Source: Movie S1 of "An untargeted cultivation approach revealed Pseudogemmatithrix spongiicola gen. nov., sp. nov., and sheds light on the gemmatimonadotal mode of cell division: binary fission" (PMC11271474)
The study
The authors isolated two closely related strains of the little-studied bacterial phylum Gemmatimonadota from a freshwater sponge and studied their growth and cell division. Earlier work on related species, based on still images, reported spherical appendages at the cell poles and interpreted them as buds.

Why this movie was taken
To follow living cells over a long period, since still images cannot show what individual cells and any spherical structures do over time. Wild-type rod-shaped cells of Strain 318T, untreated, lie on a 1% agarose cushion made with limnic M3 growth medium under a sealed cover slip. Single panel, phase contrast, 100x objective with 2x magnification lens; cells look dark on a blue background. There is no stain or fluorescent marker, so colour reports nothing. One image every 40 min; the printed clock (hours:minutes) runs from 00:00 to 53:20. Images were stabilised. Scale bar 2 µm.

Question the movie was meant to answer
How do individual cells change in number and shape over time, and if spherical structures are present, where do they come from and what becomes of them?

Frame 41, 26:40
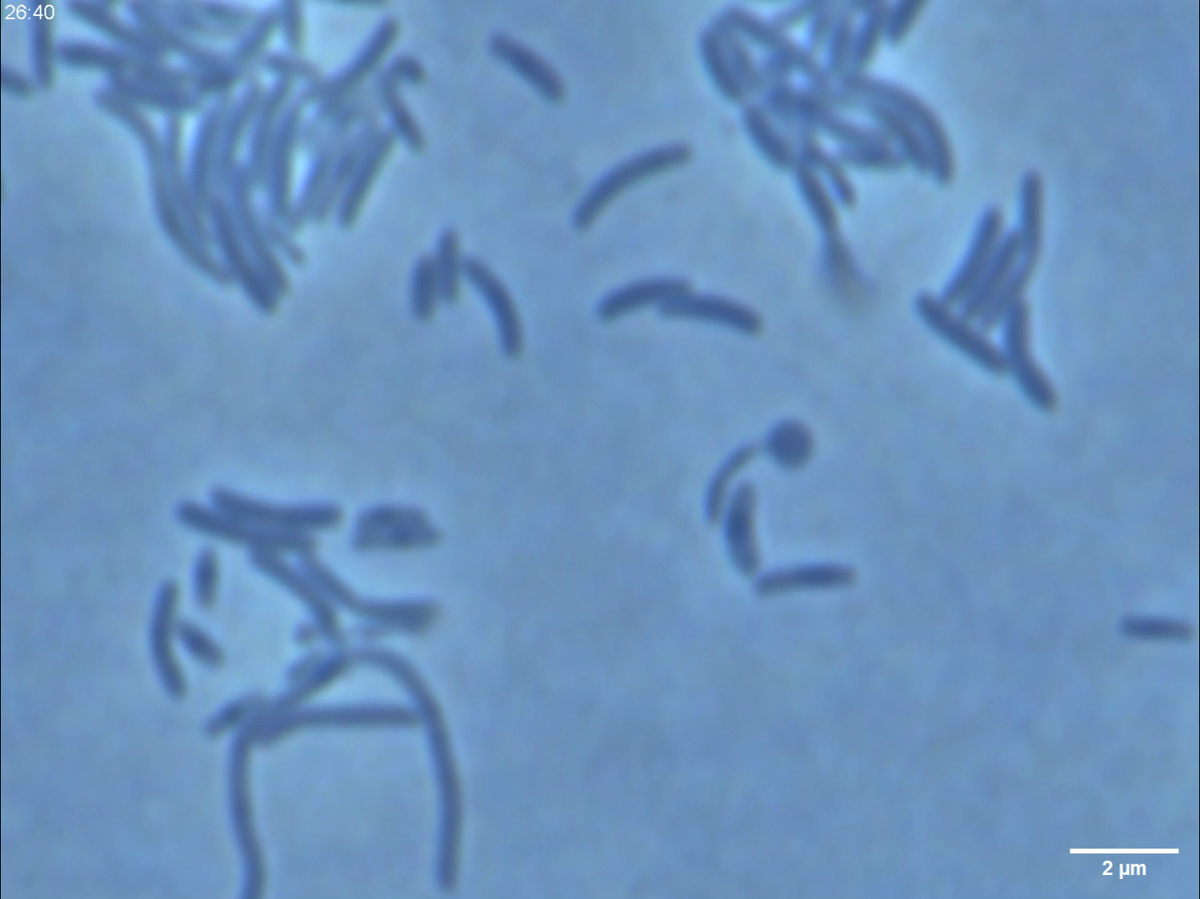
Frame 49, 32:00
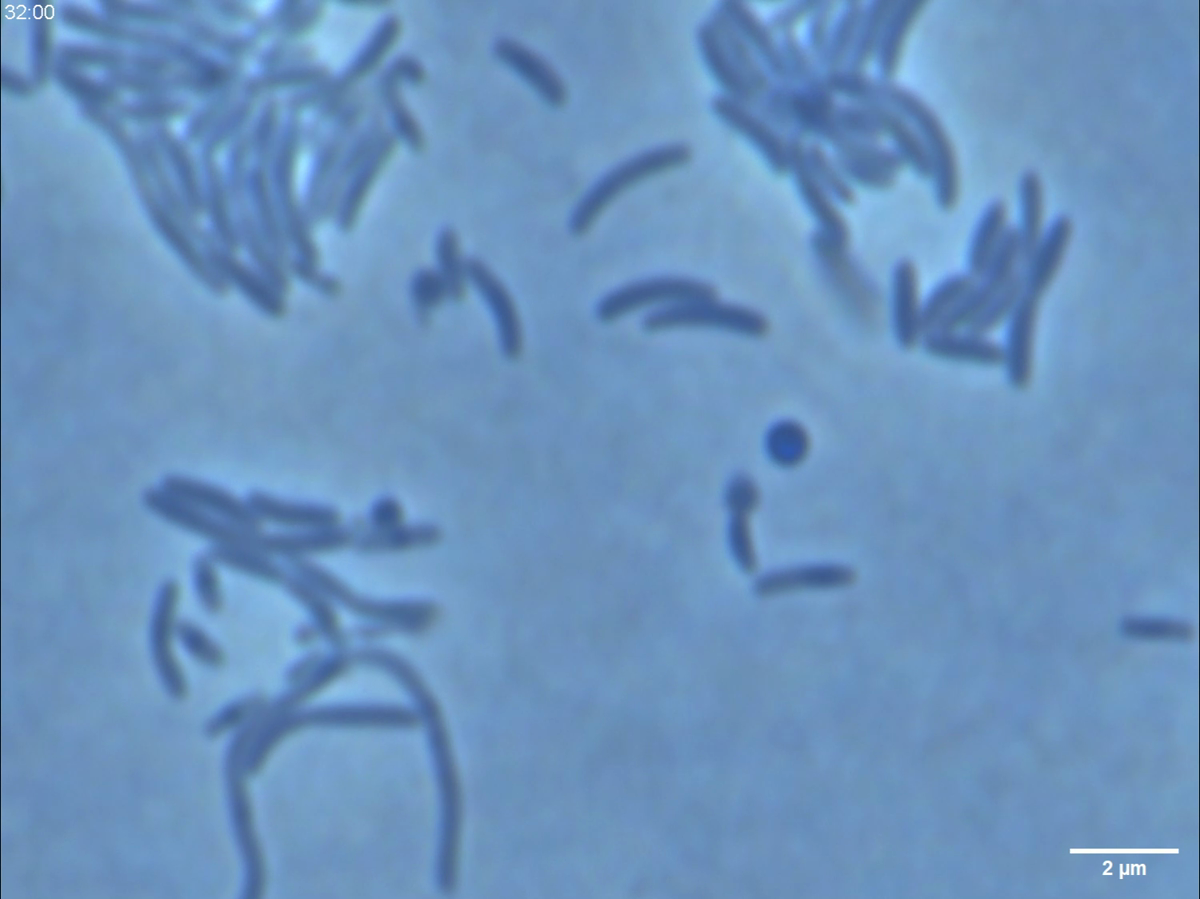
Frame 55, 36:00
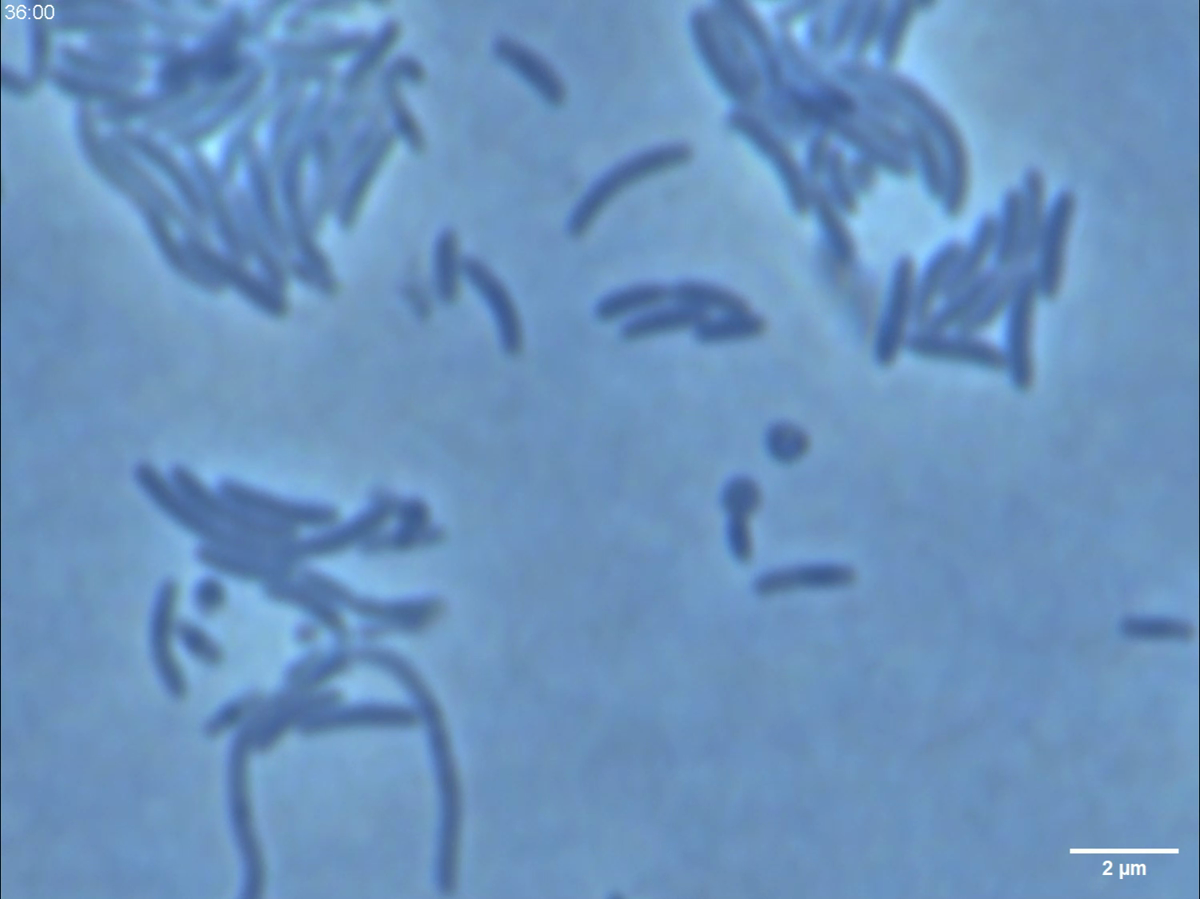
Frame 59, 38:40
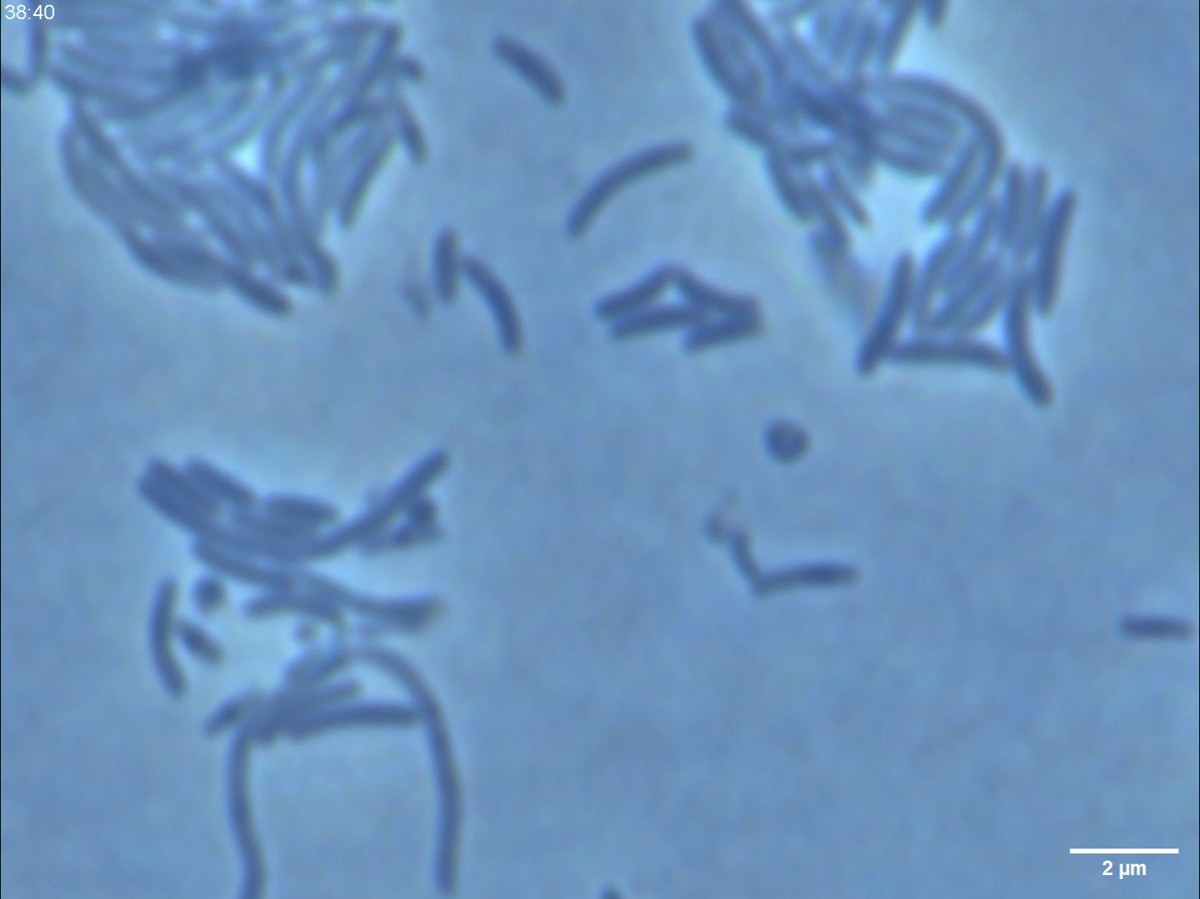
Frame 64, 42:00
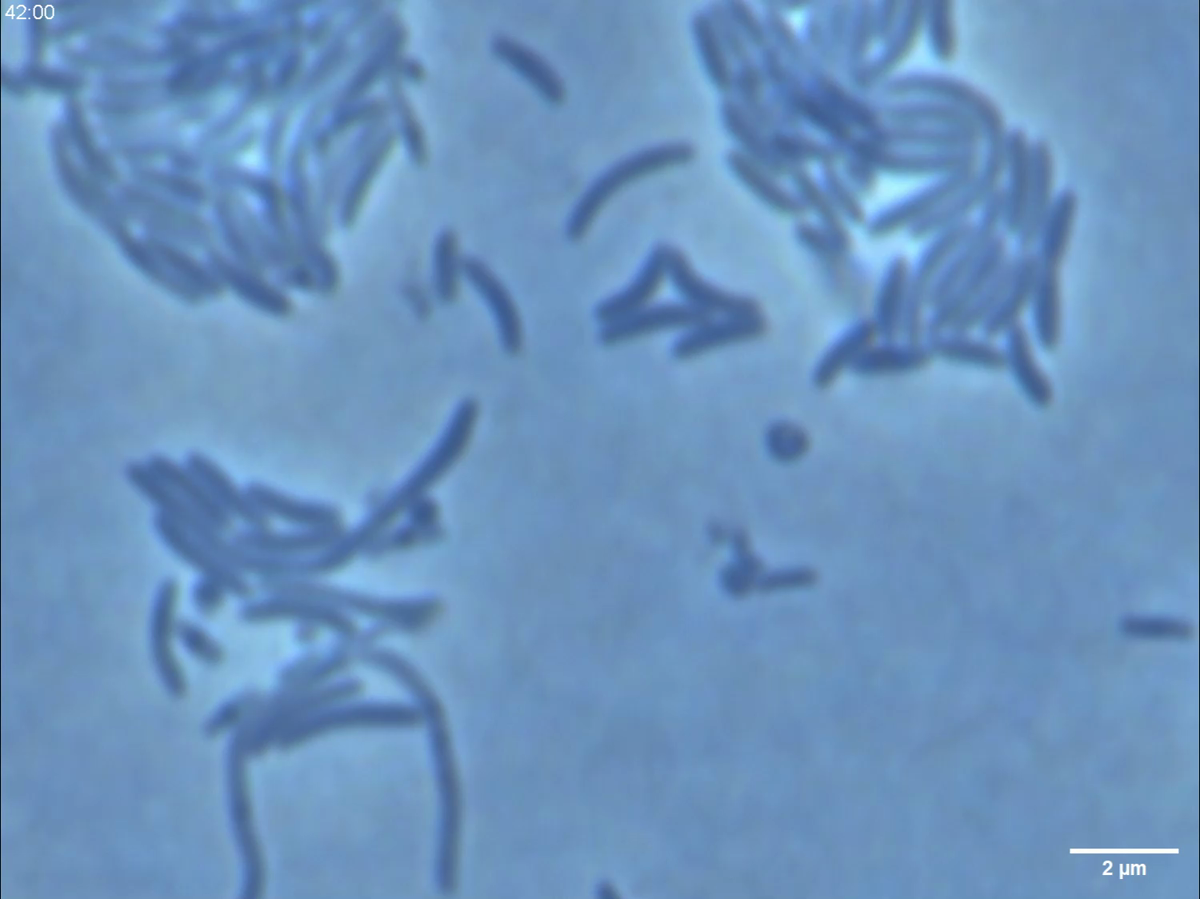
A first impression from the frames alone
Spheres come from whole non-growing rods at the rod's expense and never yield a rod, so the 'buds' look like failing cells. Seen: each sphere whose origin is visible appears within one 40-min step while the parent rod shortens or disappears (26:40, 27:20, 35:20, 42:00, 46:00, 52:00). Some collapse (by 32:40 and 38:40), others persist, and none visibly elongates or divides. Rods multiply only by near-equal splitting. Known: a true bud should grow while the mother persists, then become a cell. Inference: the polar spheres interpreted as buds in still images of related species may be rounding or dying cells. No traceable dividing lineage becomes a sphere; the parents are rods that barely grew.

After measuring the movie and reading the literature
Bacterial "buds" are rods collapsing into spheres
In this little-studied bacterium the round knobs once taken for buds appear suddenly as a non-dividing rod shortens or disappears, and none that could be followed was seen to become a new cell, which is mainly what the authors themselves reported.

What cannot be settled comes first: nothing here tests viability, wall loss or DNA content through time, so cell death and its cause are inferences.

Gemmatimonadota were named for buds seen in still images. A bud should grow while its mother keeps her size, then become a cell. Here nine spheres have a visible start. All nine are first seen within one 40-min step, and in all nine the parent rod is then shorter or gone. The reader's times are right; one event at 32:00 was missed. In two cells the whole rod is visibly taken in. Movie S2 adds one sphere of the same kind, while its single dividing lineage makes none.

No sphere was seen to elongate or divide, but only six of nine have a usable fate: two ghosts, two free compact spheres, two persisting. One has three frames of follow-up. Two are lost when a rod-like outline appears over them at 49:20, probably a neighbour. 'Never yields a rod' should therefore be read as none of the six followed, for up to 27 h.

Several measurements do not fit a simple transfer of material: one parent lengthens again for a frame, two spheres swell, and one cell's area rises as its sphere forms. Nor do the parents stand out beforehand. All six measured shrank during the first 27 h, but so did five idle rods that stayed rods, and the Movie 2 rod that later divided also shrank at first. Three of eight parents lengthened by about a tenth before rounding, four did not, and one idle control rose as well, so a failure on regrowth is only a weak lead.

The best explanation is that a non-dividing rod loses its shape and rounds up like a spheroplast. Death is slightly likelier than dormancy. Fast rounding with bursting is known in P. aeruginosa, over seconds and with an endolysin.

The main finding is the paper's own. It says the spheres never grew or divided, are not viable daughters, sometimes lyse, and that whole rods were 'sucked into' them, citing this movie; Fig. 7A arrows the same sphere. What remains is detail: counts, timing, spheres that do change size and can end free, and a figure label of 20.0 h against 26:40 on the clock. The reader's 'near-equal splitting only' is too narrow, since the paper shows asymmetric fission.

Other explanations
1) True budding. For: polar position; stalk-like links in SEM. Against: near full size in one step, parent loses length, 0 of 6 followed spheres grew. About 0.03.
2) Dormant or reversible round form, like V. cholerae spheroplasts (abstract only). For: spheres persist; DNA and membrane present. Against: no recovery seen, two ghosts; H and I unresolved. About 0.25.
3) Phage or endolysin-driven rounding (compare P. aeruginosa). For: fast rounding, some bursting. Against: authors found no complete, conserved phage gene set; spheres last hours; no visible spread. About 0.1, overlapping with wall failure.
4) Exospores. Against: key spo genes not found, lysis occurs (authors' argument). About 0.02.
5) Imaging stress. For: none before 26:40, then 3 in two frames. Against: spheres also in SEM and in stained cells. May raise the rate; no unimaged control field to test it.
6) Drift, focus or repeated-frame artefact. Rejected.

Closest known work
PMC11271474 (source, opened): same movie and main conclusion; leaves the nature of the spheres 'enigmatic'. Left over as new: only the count, timing and parent-length detail.
PMC4834629 (opened, passages): nearest outside paper. P. aeruginosa rods become round in under 5-10 s, 86% explode in under 60 s, attributed to loss of wall integrity; 33 of 156 source rods were dividing. Same rod-to-sphere change; differs in time scale, known endolysin, and dividing parents.
PMC4401780 and PMC10602287 (not opened, abstract openings only): V. cholerae spheres after wall-acting drugs; induced spheroplasts returning to rods. Both induced, not spontaneous.
PMC9862903 (opened, passages): Gemmatimonas phototrophica and calcium; nothing on sphere origin in the passages found.

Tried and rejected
Length traces from boxes that touched neighbours (parts of 33: C, H, I, crescent, 'central') are not used; a check repeats them, with edge-touching values flagged. A and G parents could not be measured alone because they overlap a neighbour. Some threshold-30 control traces broke up (Movie 2 left and small rods) and are not used. Spheres from dividing lineages: none seen, but packed clusters are unresolved. A check crop was off target; a check cut E and F, replaced by a check. The ring at the upper-left cluster and the swelling at frame 38 in a check are not counted: no clear sphere or origin. The idea that shrinkage marks cells about to round was rejected, since all 5 idle controls shrank too.

